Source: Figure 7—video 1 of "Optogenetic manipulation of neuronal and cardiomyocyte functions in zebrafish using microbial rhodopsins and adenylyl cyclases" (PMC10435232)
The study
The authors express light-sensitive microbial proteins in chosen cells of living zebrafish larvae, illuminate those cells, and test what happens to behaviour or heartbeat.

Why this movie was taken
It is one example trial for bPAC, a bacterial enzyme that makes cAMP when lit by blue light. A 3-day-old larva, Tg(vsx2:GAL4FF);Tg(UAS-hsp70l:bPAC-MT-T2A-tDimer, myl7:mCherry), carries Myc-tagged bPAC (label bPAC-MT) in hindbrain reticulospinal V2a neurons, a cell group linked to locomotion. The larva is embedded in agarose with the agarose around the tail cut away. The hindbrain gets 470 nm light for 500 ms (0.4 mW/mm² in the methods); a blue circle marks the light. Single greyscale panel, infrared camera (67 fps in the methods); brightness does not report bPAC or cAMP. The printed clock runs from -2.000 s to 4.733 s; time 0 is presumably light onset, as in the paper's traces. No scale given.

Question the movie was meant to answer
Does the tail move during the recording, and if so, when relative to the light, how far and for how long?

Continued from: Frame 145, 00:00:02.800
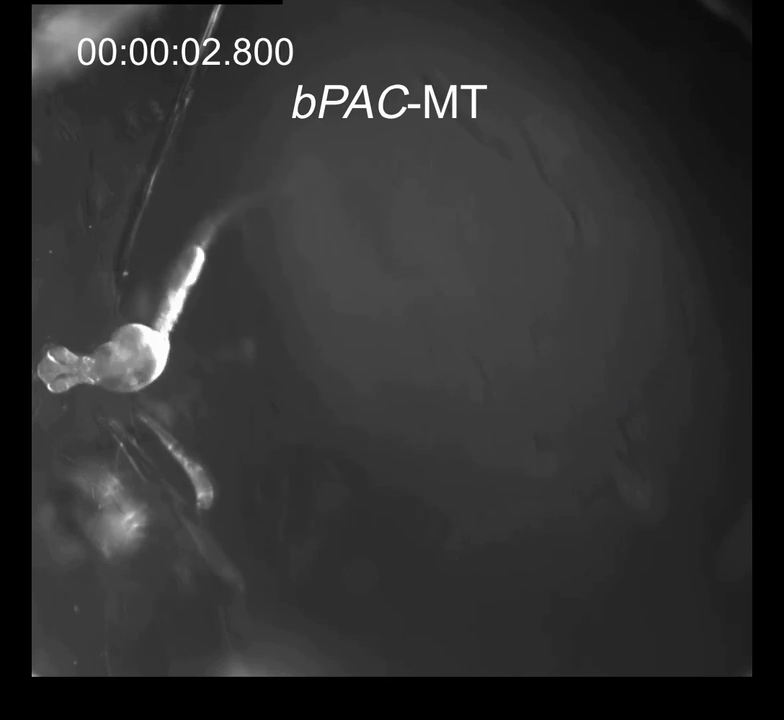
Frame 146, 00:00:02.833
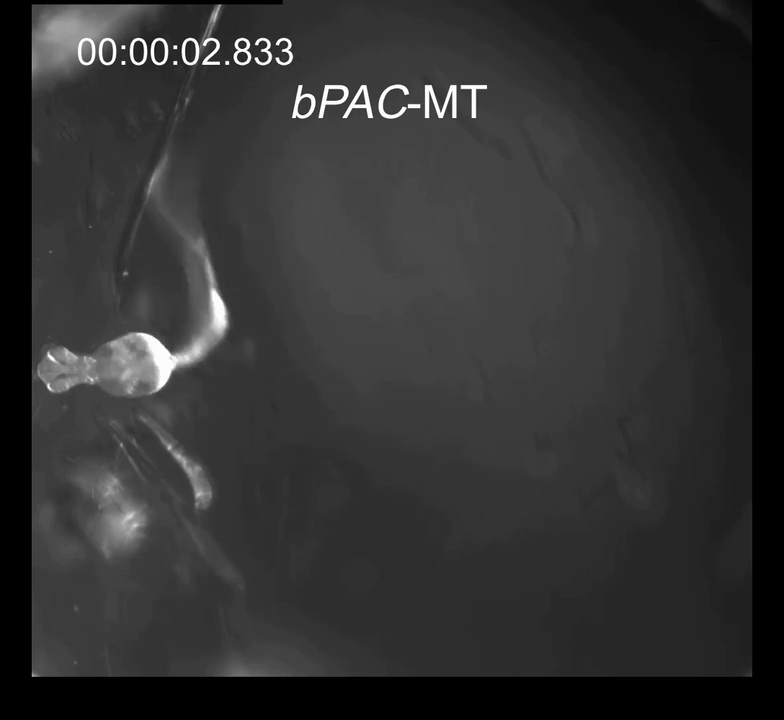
The spinal circuits are still driving rhythmic strokes that alternate along the body. Within 33 ms the tail base swings back through its resting line and slightly beyond it to the opposite side, and the yolk follows. Trunk muscle now bends the body sharply to the original side within the yolk-extension region, which was nearly straight, and the S-shape's reverse curve is gone as the far tail sweeps in to the agarose edge.

This closely repeats the posture at 2.766 s, so the body has alternated between two shapes for about two cycles. That supports a patterned rhythm over irregular thrashing, but 15 strokes per second is not secure: a rate near 45 per second, within the range reported for larval swimming, would give the same alternation at this sampling. The direction of wave travel is equally uncertain.

The base reverses sides each time the far tail does, in the opposite direction. Alternating left and right muscle activity would produce this, although recoil from the strong bend could move the base passively. Motor output has lasted at least 0.33 s, about 2.3 s after the light ended, consistent with lingering cAMP signalling or a spontaneous bout.

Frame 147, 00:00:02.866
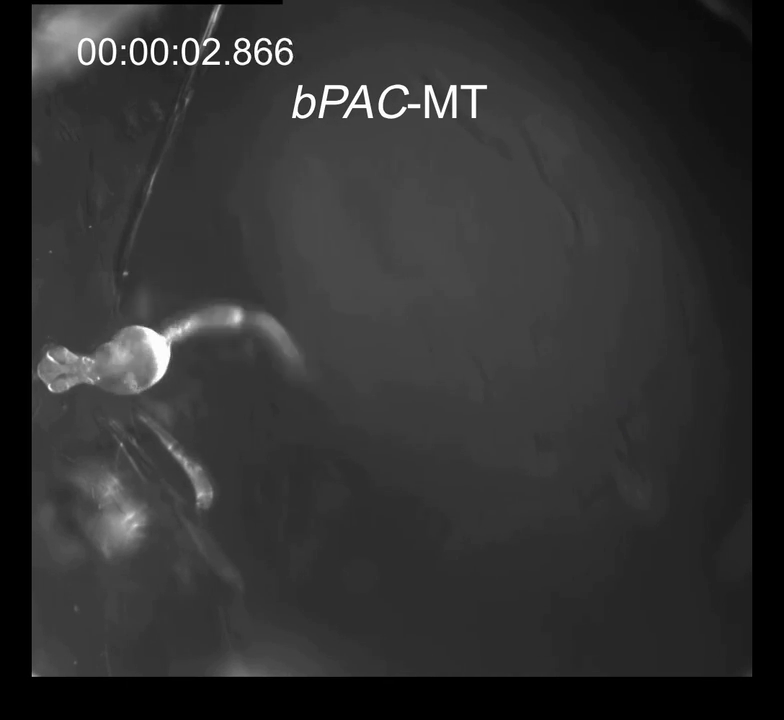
The spinal circuits are still producing strong strokes, and opposite-side trunk muscle is now probably contributing. Within 33 ms the far tail leaves the agarose edge and swings out across its resting line to the opposite side, the tip reaching about the line of the head and yolk. The tail base has returned to the original side and the yolk is tugged that way, but from the yolk extension back the body curves in the opposite direction.

This is the phase seen at 2.733 and 2.800 s, so the two-shape alternation continues. It is changing, however: the base is less steep than at 2.800 s, and the reverse curve is deeper and includes the yolk-extension region. With the far tail now clearly past its resting line, the case for left-right muscle alternation is stronger, although drag on the tail as the base swings back, or elastic recoil, could still contribute.

Motor output has lasted at least 0.37 s, about 2.4 s after the light ended, which still does not separate cAMP-driven from spontaneous movement.

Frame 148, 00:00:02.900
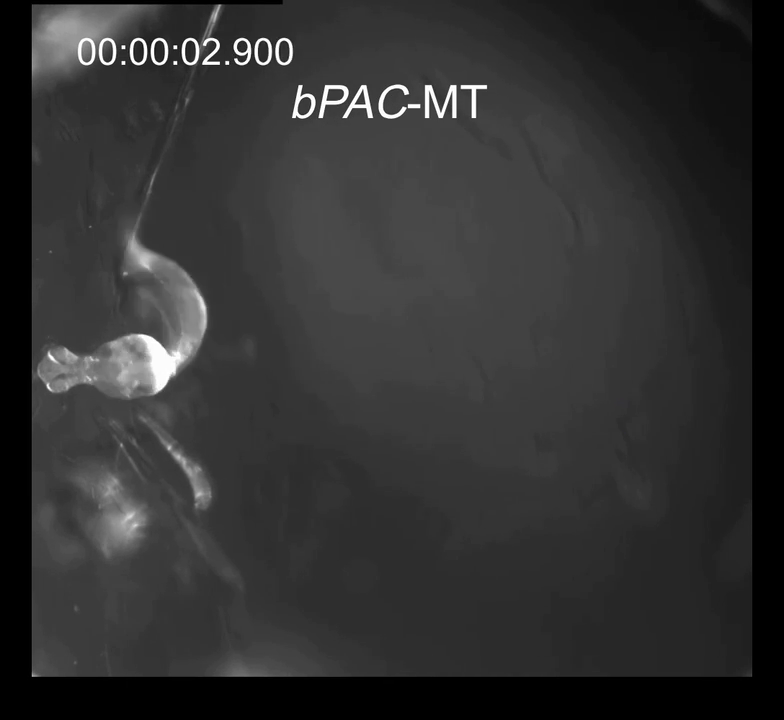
The spinal circuits have driven another strong stroke to the original side, and trunk muscle now appears to be contracting along much of the tail at once. Within 33 ms the reverse curve seen at 2.866 s disappears and the body forms one broad C from just behind the yolk, with the far tail back at the agarose edge. The yolk and the very front of the tail base again swing slightly past their resting position to the opposite side. The bend's breadth probably reflects blur as the tail sweeps quickly inward, although a slight roll could add to it.

This is the phase seen at 2.766 and 2.833 s, but the sharp local bend has become a smoother, longer one. The rhythm is therefore continuing while its shape changes, which fits shifting muscle timing along the body, or contact with the agarose altering the curve. The strongest bending remains one-sided, with the base again moving opposite to the tail behind it.

Movement has lasted at least 0.4 s, with no sign yet of the motor drive ending.

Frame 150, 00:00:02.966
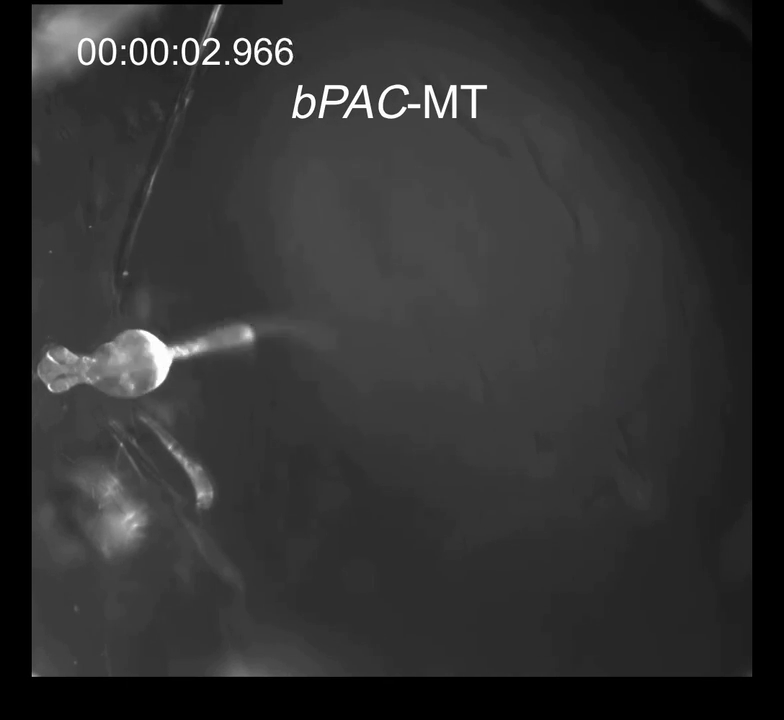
The motor circuits have broken the two-shape rhythm: trunk muscle holds and tightens the one-sided bend before the tail opens. At 2.933 s, when the earlier alternation predicted an open tail, the tail is instead curled into a tight hook, its far end beside the yolk. By 2.966 s the body has swung out almost straight. This could mean a longer contraction and a slowing rhythm, or a fast beat slipping out of step with the 33 ms sampling.

The opening is fast enough to need opposite-side muscle, elastic recoil or both. The tail base and yolk are back on their resting line, whose slight obliqueness is the mounting angle, but the faint, smeared far tail curves past that line to the opposite side, so the tail is still moving and is not yet at rest.

Movement has now lasted at least 0.47 s, about 2.5 s after the light ended.

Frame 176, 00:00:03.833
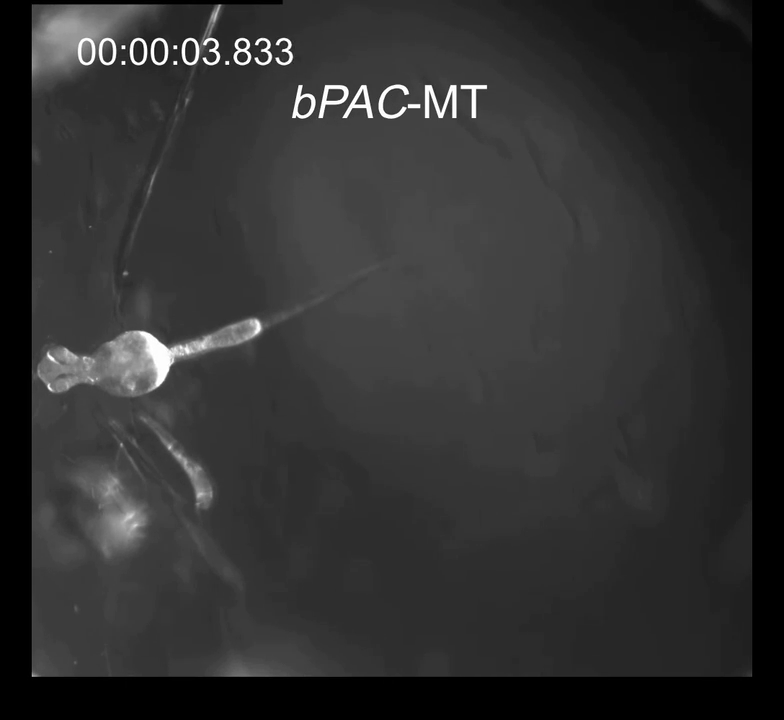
The spinal motor circuits deliver a few last alternating strokes and then wind down, and the larva returns to rest. At 3.000–3.033 s the tail base swings to the side opposite the early bends while the far tail bends strongly to the original side; by 3.066–3.100 s both have reversed, the far tail's tip passing the head-yolk axis. They reverse again at 3.133 s, and at 3.166–3.200 s the far tail is back on the opposite side, its tip well past that axis. This repeated exchange, about 10 per second as sampled, makes left-right alternation likely, with muscle of both sides contributing, and the strokes shrink as the drive fades.

From about 3.23 s the nearly straight tail drifts back without another powered stroke. It passes its pre-light line near 3.43 s and keeps going, settling by about 3.67 s some 6° further toward the early bending side, mostly through curvature of the far tail. Elastic recoil alone would be expected to stop at the old line, so weak residual muscle tone on that side is possible, as is a lasting passive set or slight roll of the tail; the head and yolk have returned to their places.

Strong strokes lasted about 0.7 s. In other work, larvae at 3 days can swim spontaneously for seconds (PMC7029186), so this duration does not favour prolonged V2a drive. The bout's end need not mean cAMP is back to baseline, since drive could simply have fallen below threshold.

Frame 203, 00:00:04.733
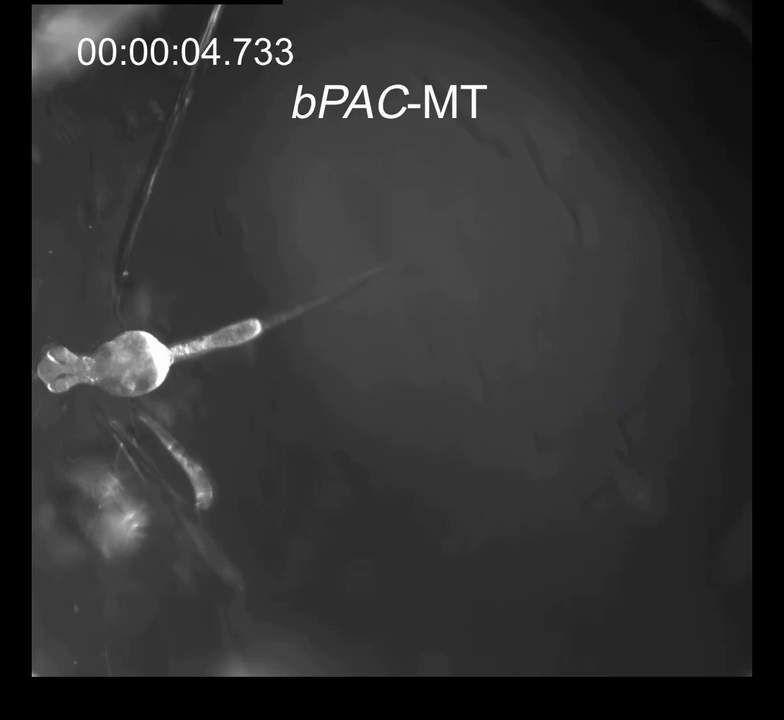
The spinal motor circuits stay quiet for this 0.9 s: no second bout or stroke appears. The tail keeps most of its new offset, resting about 6° further toward the early bending side than before the light and easing back by less than 1°. Such a slow change is not a swimming stroke; it could be fading one-sided muscle tone or passive relaxation of the tail. Rest has now lasted about 1.1 s. Descending V2a drive is therefore probably below the level needed to recruit swimming, although cAMP could still be raised, since one bout can end through refractoriness or inhibition in the motor circuits while the second messenger persists. In neurons in other work, a cAMP-gated current evoked by a brief flash on bPAC took about 10 s to fall to half its peak (PMC8522238).

In this trial, the tail moved in one bout, starting 2.47–2.50 s after light onset, with bends strong enough to curl its far end back beside the yolk. Strong strokes lasted about 0.7 s, followed by a slow return. The delay fits cAMP acting through slower steps, but ruling out a spontaneous bout needs repeated trials and illuminated siblings lacking bPAC.

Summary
Reticulospinal V2a neurons in the hindbrain excite spinal circuits that drive trunk muscle. Here they carry bPAC, which should make cAMP in blue light. cAMP probably alters excitability through channels or PKA, but the movie shows only the resulting movement. The larva rested from -2.000 s through the light pulse (circle present from 0.000 to 0.500 s, gone by 0.533 s) and was still straight in every frame up to 2.466 s. By 2.500 s trunk muscle had thrown the tail strongly to one side. Repeated strokes followed, the strongest bends on that side, with hooks near 2.566 and 2.933 s. Between strokes the tail base swung across its resting line in opposite phase to the tail behind it (opposite side at 2.766 and 2.833 s, original side at 2.800 and 2.866 s), and from 2.866 s the far tail also crossed. Smaller, clearly alternating strokes ran from 3.000 to 3.200 s. The tail then drifted back, passed its old line near 3.43 s and settled by about 3.67 s some 6° further toward the original bending side. No second bout followed up to the last frame at 5.000 s.

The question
Yes, the tail moves, in one bout. It starts 2.47–2.50 s after light onset, just under 2 s after the pulse ended (straight at 2.466 s, bent at 2.500 s). The tail curls until its far end lies beside the yolk (2.566, 2.933 s), well beyond a right-angle bend. To the other side it reaches the head-yolk line (2.866 s) and passes it (3.100 and 3.200 s). Strong strokes last about 0.7 s, to roughly 3.20 s, with slow settling to about 3.67 s. The movie answers this clearly for occurrence, timing and duration, but only partly for extent and beat rate because of blur and 33 ms sampling. It cannot show that light caused the bout.

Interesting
1. The strongest bends favour one side, yet base and far tail swing about the resting line in opposite phase. Left-right muscle alternation with a bias is likely; recoil of the base from a bend behind it, or water drag, could mimic part of it. The bias could reflect unequal V2a activation, struggling or asymmetric mounting. Unilateral illumination, reversed mounting and filming at several hundred frames per second, ideally with bilateral motor-nerve recordings, would separate these.

2. Movement begins abruptly after more than two silent seconds. Channelrhodopsin in the same cells acts within about 0.06 s, and a Gq-coupled rhodopsin after about 3 s (PMC10435233), so a second-messenger route fits. In other neurons, a bPAC-driven, cAMP-gated current peaked about 1.2 s after a brief flash (PMC8522238), so the delay may lie partly in steps after cAMP rises, such as PKA or recruitment of the spinal circuits. A chance bout is possible; my confidence is low to moderate. A cAMP sensor with calcium imaging, varied light doses, and repeated trials with bPAC-negative siblings would test it. Imaging light must not activate bPAC.

3. The tail rests about 6° toward the favoured side afterwards, mostly through curvature of the far tail, and eases back by less than 1° before the end. The head and yolk are back in place and the far tail is free of agarose, so slippage of the body is an unlikely full explanation; residual muscle tone, a passive set of the tail or a slight roll remain. The offset is fairly certain, a physiological origin is not. Longer filming, motor-nerve recording, and muscle relaxation after the bout would help: tone should fade, a passive set should not depend on nerve activity.

